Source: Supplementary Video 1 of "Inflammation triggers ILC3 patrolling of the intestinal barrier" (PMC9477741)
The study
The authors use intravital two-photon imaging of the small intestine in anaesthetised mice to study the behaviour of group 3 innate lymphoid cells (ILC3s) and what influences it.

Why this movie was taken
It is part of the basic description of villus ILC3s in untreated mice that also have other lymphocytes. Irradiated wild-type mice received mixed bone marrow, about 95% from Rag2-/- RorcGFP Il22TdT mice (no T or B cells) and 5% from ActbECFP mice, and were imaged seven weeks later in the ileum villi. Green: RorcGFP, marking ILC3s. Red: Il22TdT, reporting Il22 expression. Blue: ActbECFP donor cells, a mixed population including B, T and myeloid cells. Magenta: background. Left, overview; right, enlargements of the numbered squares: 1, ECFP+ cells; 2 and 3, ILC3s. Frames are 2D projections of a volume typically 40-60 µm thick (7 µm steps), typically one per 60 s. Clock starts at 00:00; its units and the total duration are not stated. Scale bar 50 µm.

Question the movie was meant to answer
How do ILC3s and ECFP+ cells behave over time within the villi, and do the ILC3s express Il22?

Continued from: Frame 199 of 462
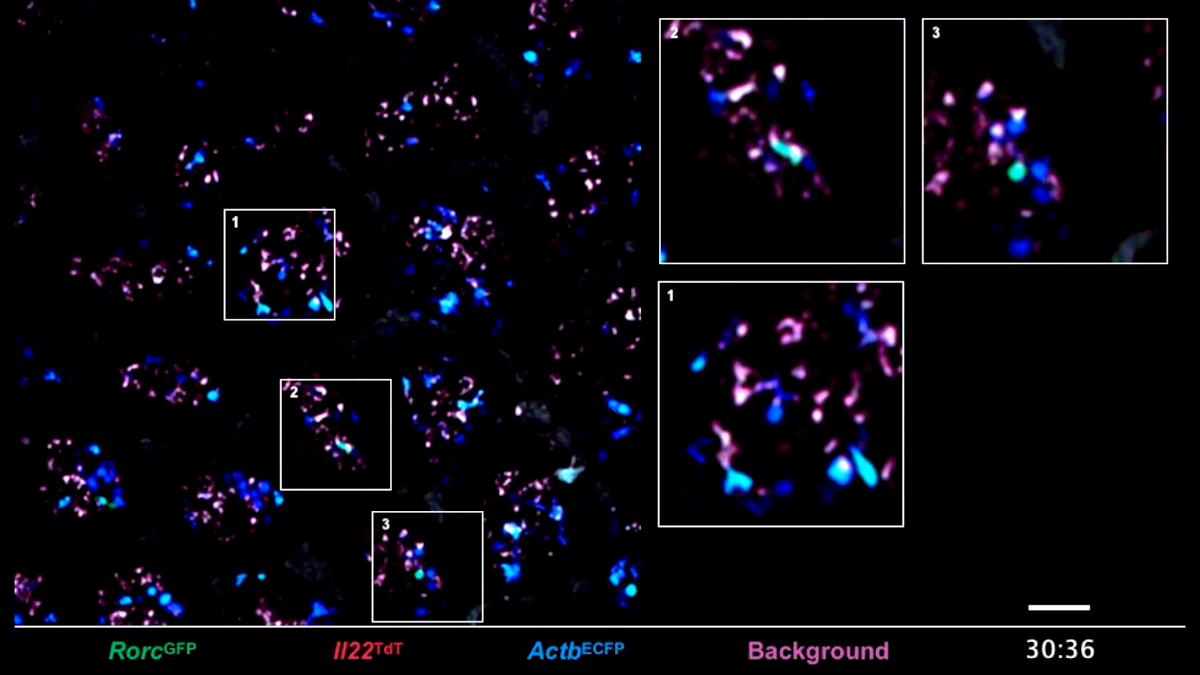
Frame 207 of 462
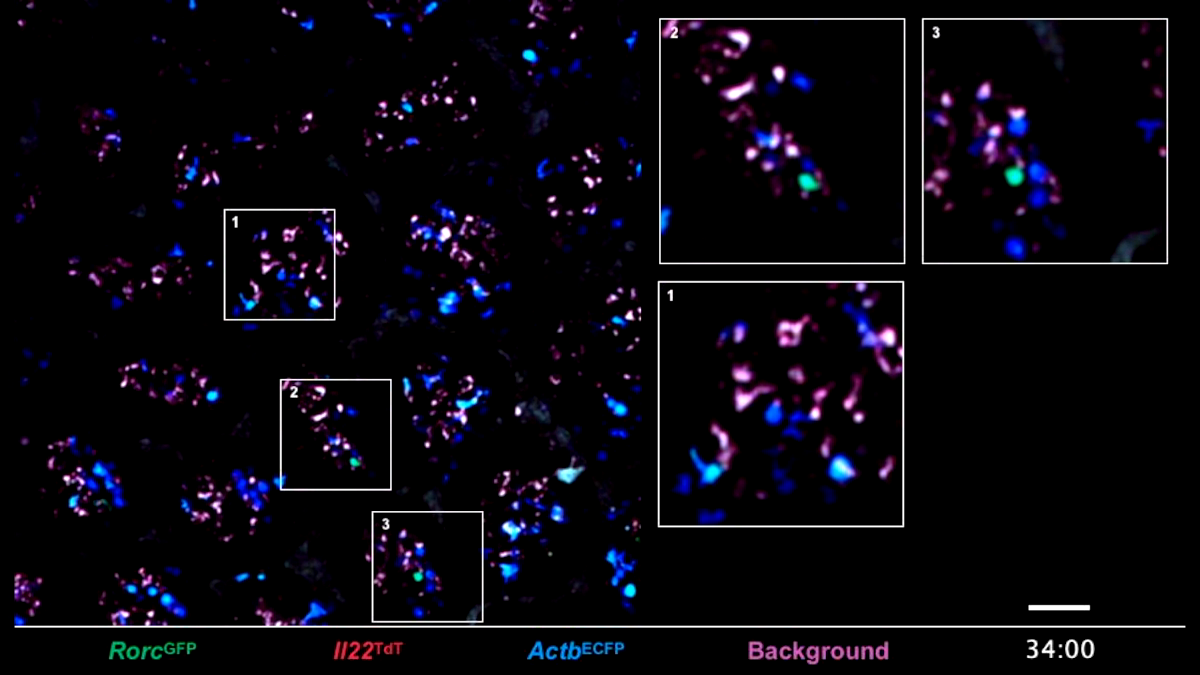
The square 2 ILC3 makes its longest clear step so far. Its stretched body shifts down the core, still elongated at 32:18, and is compact by 34:00, roughly 14 µm from where it lay at 30:36. Extension followed by rear retraction would produce this. Background spots beside it stay put, so tissue drift is not the cause. Its ECFP-like signal moves with the cell and fades together with RorcGFP, as spectral overlap would; the ECFP+ body left near its former site is a separate cell. The square 3 ILC3 briefly becomes angular, then rounds up in place. Neither shows convincing Il22TdT.

In square 1 the elongated visitor is gone by 32:18, leaving the stationary round cell alone after another short encounter. The branched ECFP+ cell moves about 10 µm farther away, spreading arms and then keeping one long, thin process. In the core's middle, an ECFP+ cell slides around its compact neighbour without stopping, as expected for brief scanning.

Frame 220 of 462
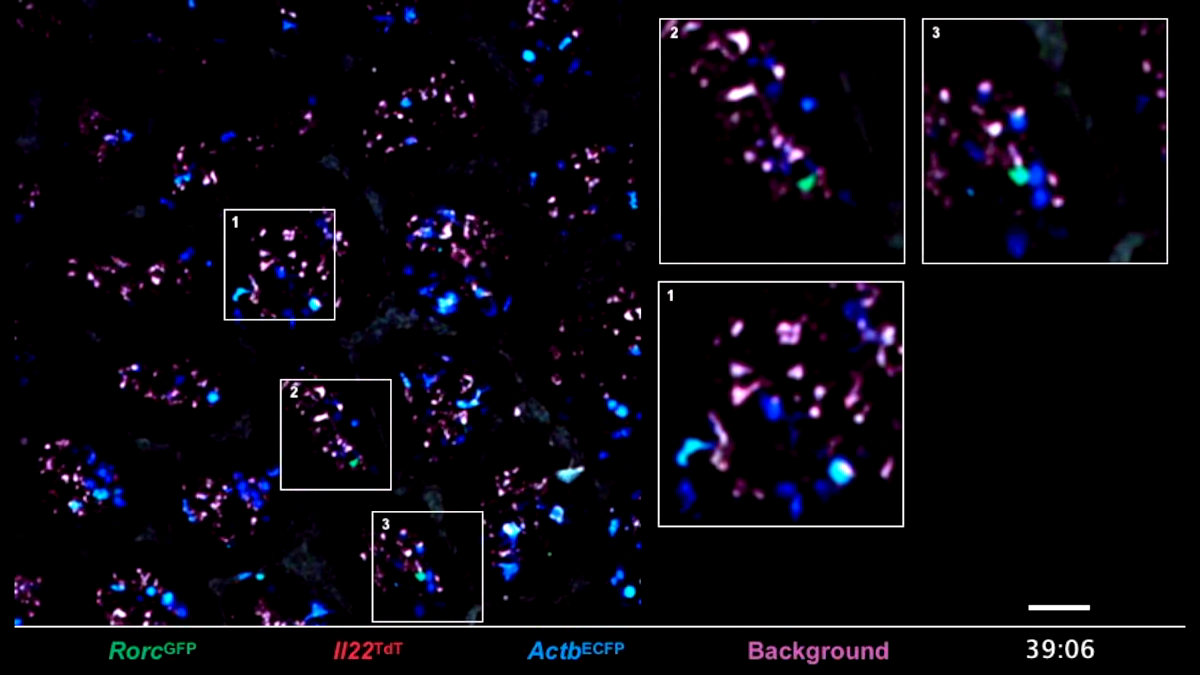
The square 2 ILC3 holds its new position after the long step, so its movement looks like occasional relocation between pauses rather than steady travel. Over these five clock units it stretches sideways, flattens and becomes wedge-shaped, with almost no net shift. The cortex therefore stays active without propelling the cell, perhaps because adhesion or local cues hold it. A nearby ECFP+ cell slips roughly 10 µm along the same core.

In square 3 the ILC3 alternates between angular and round shapes, and ends with a blunt extension toward the upper of the two ECFP+ bodies beside it. All three keep their positions, so this grouping outlasts the brief encounters in square 1, although projection cannot prove contact. Neither ILC3 shows convincing Il22TdT.

In square 1 the branched ECFP+ cell moves about 10 µm early on, then stops and turns from star-shaped to lobed to hooked, reaching an arm toward a stationary background structure. A dimmer ECFP+ cell stretches and probably crawls 20 µm or more across the core, while the round cell stays put.

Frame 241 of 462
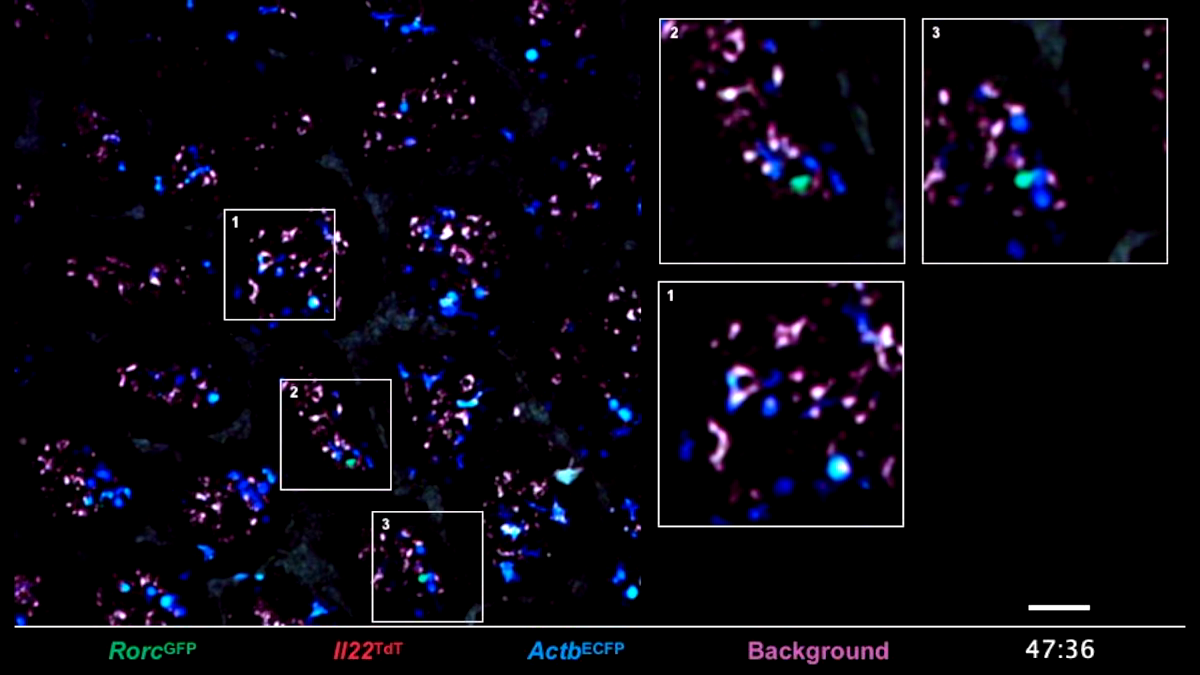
The branched ECFP+ cell ends its pause and makes a fast run, while the ILC3s stay at their posts. In square 1 the cell only reshapes until 40:48, then sends an arm onto the neighbouring background structure at 42:30. By 44:12 it has thinned and bridged to the next structure, and by 47:36 it is wrapped around that one, roughly 30 µm from its start. It probably uses these structures, perhaps stroma or autofluorescent macrophages, as a scaffold or squeezes between them. The round ECFP+ cell still does not move.

In square 2 ECFP+ cells come to the ILC3 instead: one lies along its outer side at 42:30, several gather around it by 45:54, and one is already about 10 µm away at 47:36. The ILC3 changes outline but hardly shifts, so mobile neighbours could bring signals to a stationary ILC3, though no signalling is visible. The square 3 ILC3 thins at 42:30, dips a few micrometres and points a narrow tail at the lower of its two ECFP+ neighbours, then returns and rounds up by the upper one. Neither ILC3 gains convincing Il22TdT, despite this company.

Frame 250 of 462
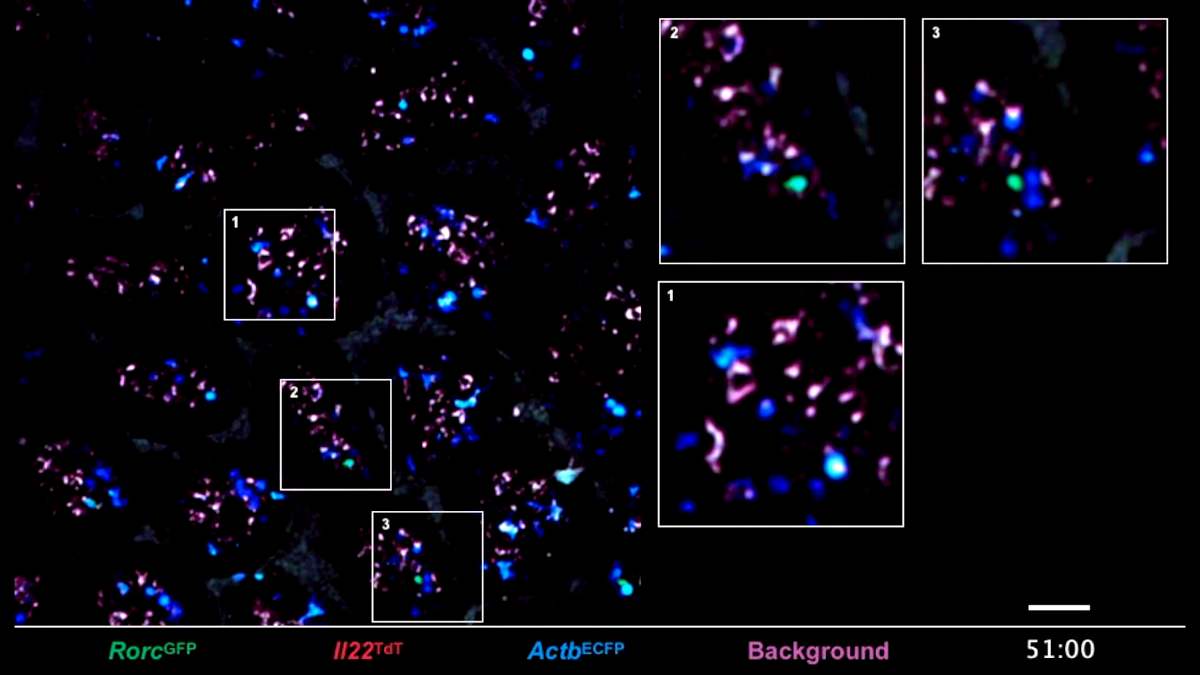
The branched ECFP+ cell in square 1 lets go of the background structure it had wrapped. By 49:18 its body has pushed out on the far side, with ECFP signal still draped over the structure. By 51:00 it has pulled free as a lobed body about 10 µm away, leaving the structure in place and unchanged. That favours brief use as a foothold, or an obstacle to squeeze past, over lasting adhesion or engulfment. The bright round ECFP+ cell still holds its place.

The square 2 ILC3 goes from angular to oval to wedge-shaped with almost no net shift, while its company thins: the ECFP+ cell on its outer side stretches and moves about 8 µm away, and others shuffle nearby. The gathering was therefore transient.

In square 3 the ILC3 rounds up and a narrow gap opens beside its two ECFP+ neighbours. All shift by 2-3 µm in the same direction as the background spots, so at least half of this is tissue drift. Neither ILC3 gains convincing Il22TdT.

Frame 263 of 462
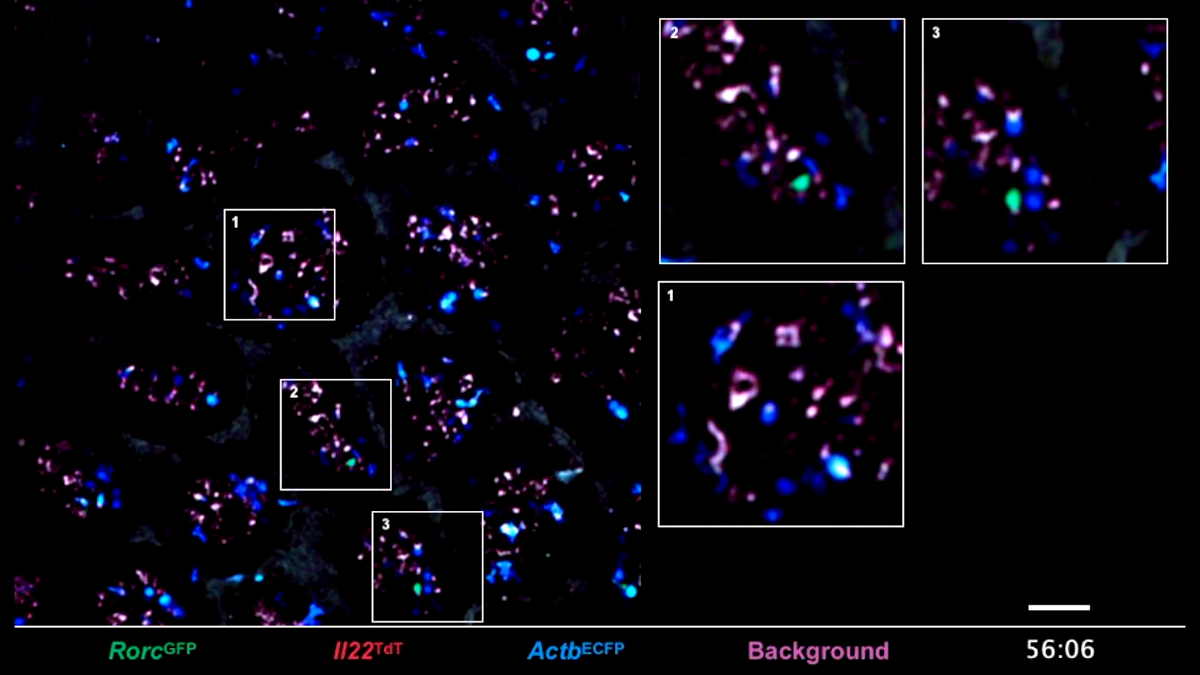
The ILC3s exchange close neighbours through small adjustments while holding their posts. In square 3 the ILC3 closes last interval's gap by 52:42, then stretches against the upper ECFP+ body at 54:24. By 56:06 it has slid about 7 µm along the core and rounded up beside the lower one, with a narrow gap. Its surroundings barely shift, so this is active movement rather than drift. The two ECFP+ bodies stay where they are as the ILC3 passes from one to the other, so the mobile partner in this small group is the ILC3.

In square 2 ECFP-like signal floods the almost stationary ILC3 at 52:42, then a distinct ECFP+ body appears alongside at 54:24 and is gone by 56:06. This supports an overlying or adjacent visitor, although spectral overlap remains possible.

The branched ECFP+ cell in square 1 moves about 7 µm onto another background structure and stretches along it, again perhaps using a foothold; the bright round cell stays put. Neither ILC3 shows convincing Il22TdT, so these encounters bring no visible induction.

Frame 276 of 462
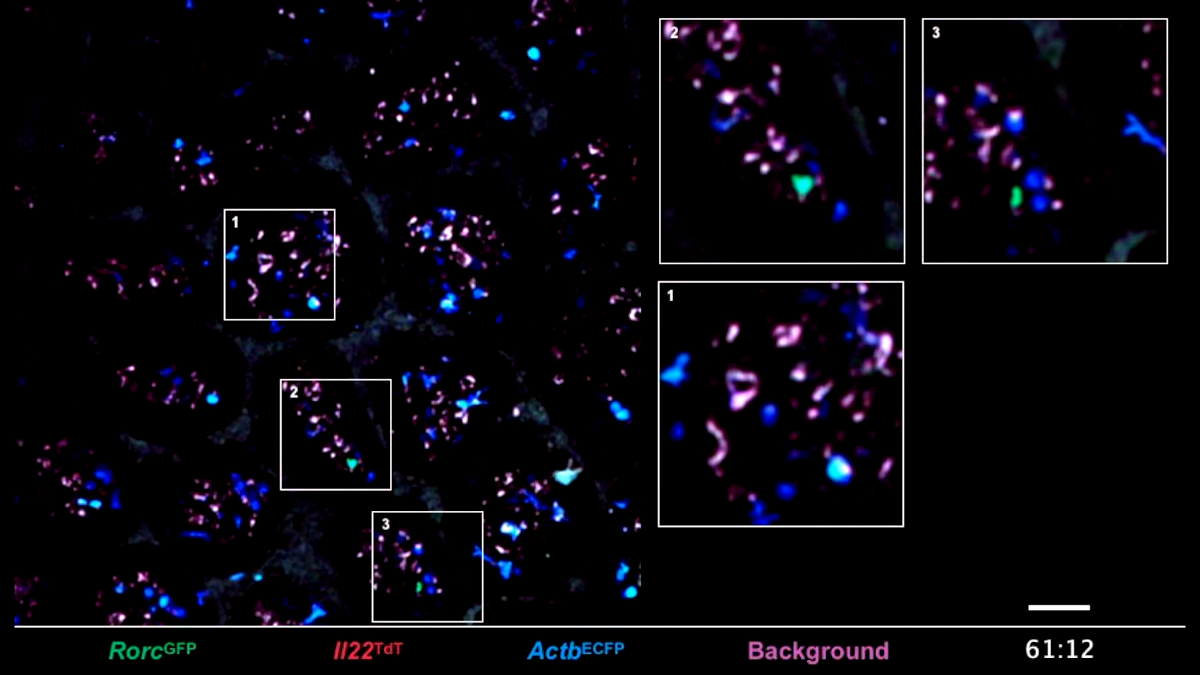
The branched ECFP+ cell in square 1 now crawls about 20 µm toward the villus edge, while both ILC3s hold their posts. It has let go of the background structure by 57:48, then advances in fairly even steps as an elongated and later forked body. No background structure lies along this path, so footholds like those I suggested may help but are not required; the cell is probably moving toward or into the unlabelled epithelium. The round ECFP+ cell stays put. In an unboxed villus another ECFP+ cell covers a similar distance, forming and drawing in arms as it goes, so branching here accompanies crawling rather than marking a rooted cell.

The square 2 ILC3 goes from oval to wedge-shaped without net shift, while its outer ECFP+ neighbour stretches, compacts and moves off about 6 µm. The square 3 ILC3 narrows in place beside the same two ECFP+ bodies, by squeezing or partly leaving the imaged depth; a forked ECFP+ cell reaches in from the neighbouring villus side by 61:12. Convincing Il22TdT remains absent.

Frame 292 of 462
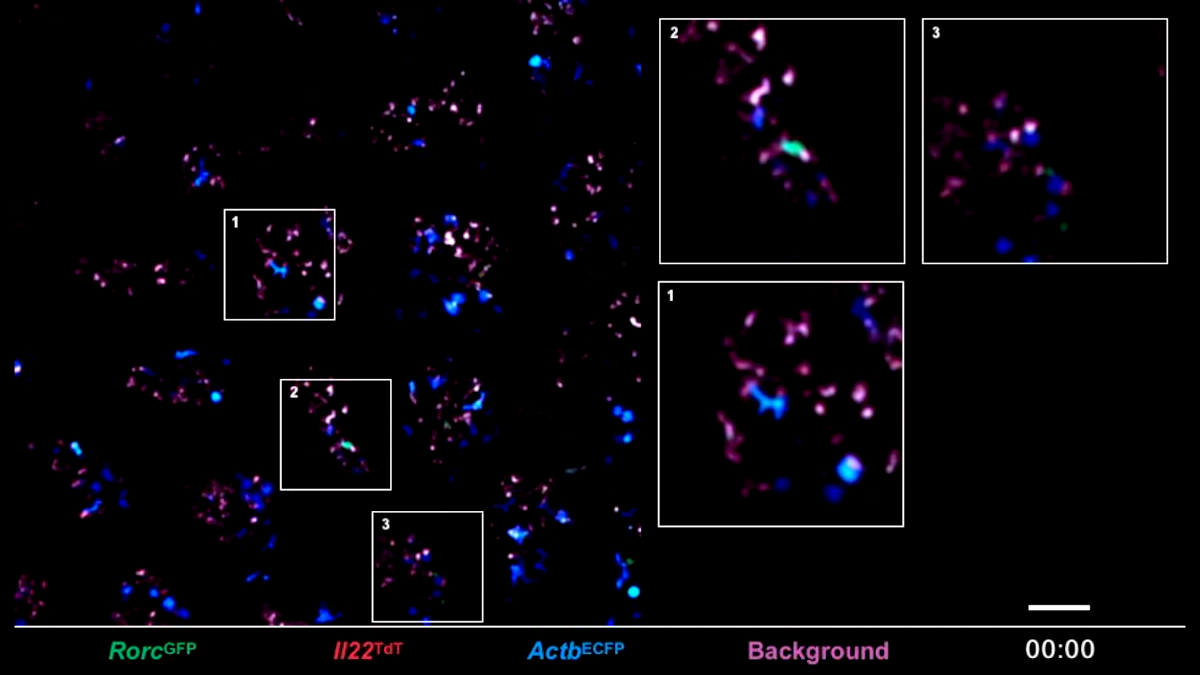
The ILC3s finish the recording at their posts while the ECFP+ cells keep roaming; at 00:00 the movie then starts again, so the apparent jump in cell positions is a replay.

Before that, the branched ECFP+ cell in square 1 turns back. It forks at the villus edge, then by 66:18 lengthens and moves about 7 µm toward the core. My suggestion that it was heading into the epithelium is thus unsupported. The forked ECFP+ cell near square 3 becomes rod-shaped and crawls about 20 µm along the villus side, slowing toward the end.

The square 2 ILC3 changes from wedge to oval with little shift, while its outer ECFP+ neighbour moves about 8 µm away. The square 3 ILC3 shrinks and dims at 62:54 and 64:36, then recovers as a round body beside the two ECFP+ bodies; it probably dips partly out of the imaged depth.

Comparing start and finish, the square 2 ILC3 lies about 14 µm from its first position, or about 18 µm once the opposing drift of the tissue is allowed for. Nearly all of that was gained by 34:00. Repeated reshaping and short steps therefore gave local surveillance with little net travel, without convincing Il22TdT.

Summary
ILC3s in the villus core probably sense myeloid and tissue signals from local posts, while roaming lymphocytes and myeloid cells pass by. From 00:00 the sparse RorcGFP+ ILC3s lie among many ECFP+ cells. The square 2 ILC3 spends the first half on short trips: about 10 µm out by 08:30 and back by 13:36, about 11 µm to the other side of the core by 18:42 and mostly back by 30:36, then a 14 µm step by 34:00. After that it keeps changing shape but hardly moves, ending about 18 µm from its start relative to the tissue. The square 3 ILC3 reshapes beside two stationary ECFP+ bodies, sliding 7 µm from one to the other by 56:06. ECFP+ cells vary: the branched one in square 1 travels about 30 µm by 05:06, closely associates with a round neighbour from 18:42 to 22:06, separates, then runs about 30 µm by 47:36. The round cell hardly moves. Protrusion and rear retraction probably drive the crawling. At frame 292 the movie restarts.

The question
Partly answered. The followed ILC3s are dynamic in shape but stay local (frames 156, 190 and 241; 13:36 to 47:36). If the clock reads minutes and seconds, as its carry at 60 suggests, the square 2 ILC3 averages about 1.6 µm/min, falling to about 0.7 after 34:00, against about 4 for the branched ECFP+ cell. That supports poor motility without complete arrest. In other work, motile ILCs around colonic cryptopatches of mice lacking T and B cells averaged about 9 µm/min [PMC4733039]. The contrast is not uniform: some ECFP+ cells are stationary, and over some intervals displacements were similar. In unboxed villi other RorcGFP+ cells shift, appear and vanish, probably in depth. Convincing Il22TdT appears in neither ILC3. The same reporter is plain in many RorcGFP+ cells in this study's movies of Rag2-/- villi and a chimera follicle, so absence here fits low expression, though display scaling and bright background could hide a weak signal. A few cells do not establish the population's behaviour.

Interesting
First, the round ECFP+ cell holds its place while others approach and leave. It overlaps a bright background spot throughout, so it could be a resident, autofluorescent myeloid cell; a plasma cell is another option. I am confident it stays put, but unsure of its identity or true contact. CD11c, CX3CR1 or CD138 reporters with finer depth steps would test this.

Second, the square 2 ILC3 switches from out-and-back trips to about half an hour of reshaping on one spot, as if anchored while its cortex stays active. The switch is clear in this cell; anchoring is a guess, and whether others do it is unknown. Acute integrin or chemokine-receptor blockade, with drift-corrected 3D tracking, would show whether it releases them.

Third, the branched ECFP+ cell wraps a background structure at 47:36 and leaves by 51:00. The structure might be a foothold, an obstacle or a sampled macrophage. The overlap is clear, the purpose uncertain, and a later crawl of about 20 µm used no such structure. Labelling stroma and macrophages, then comparing dwell times with randomised tracks, would test it.

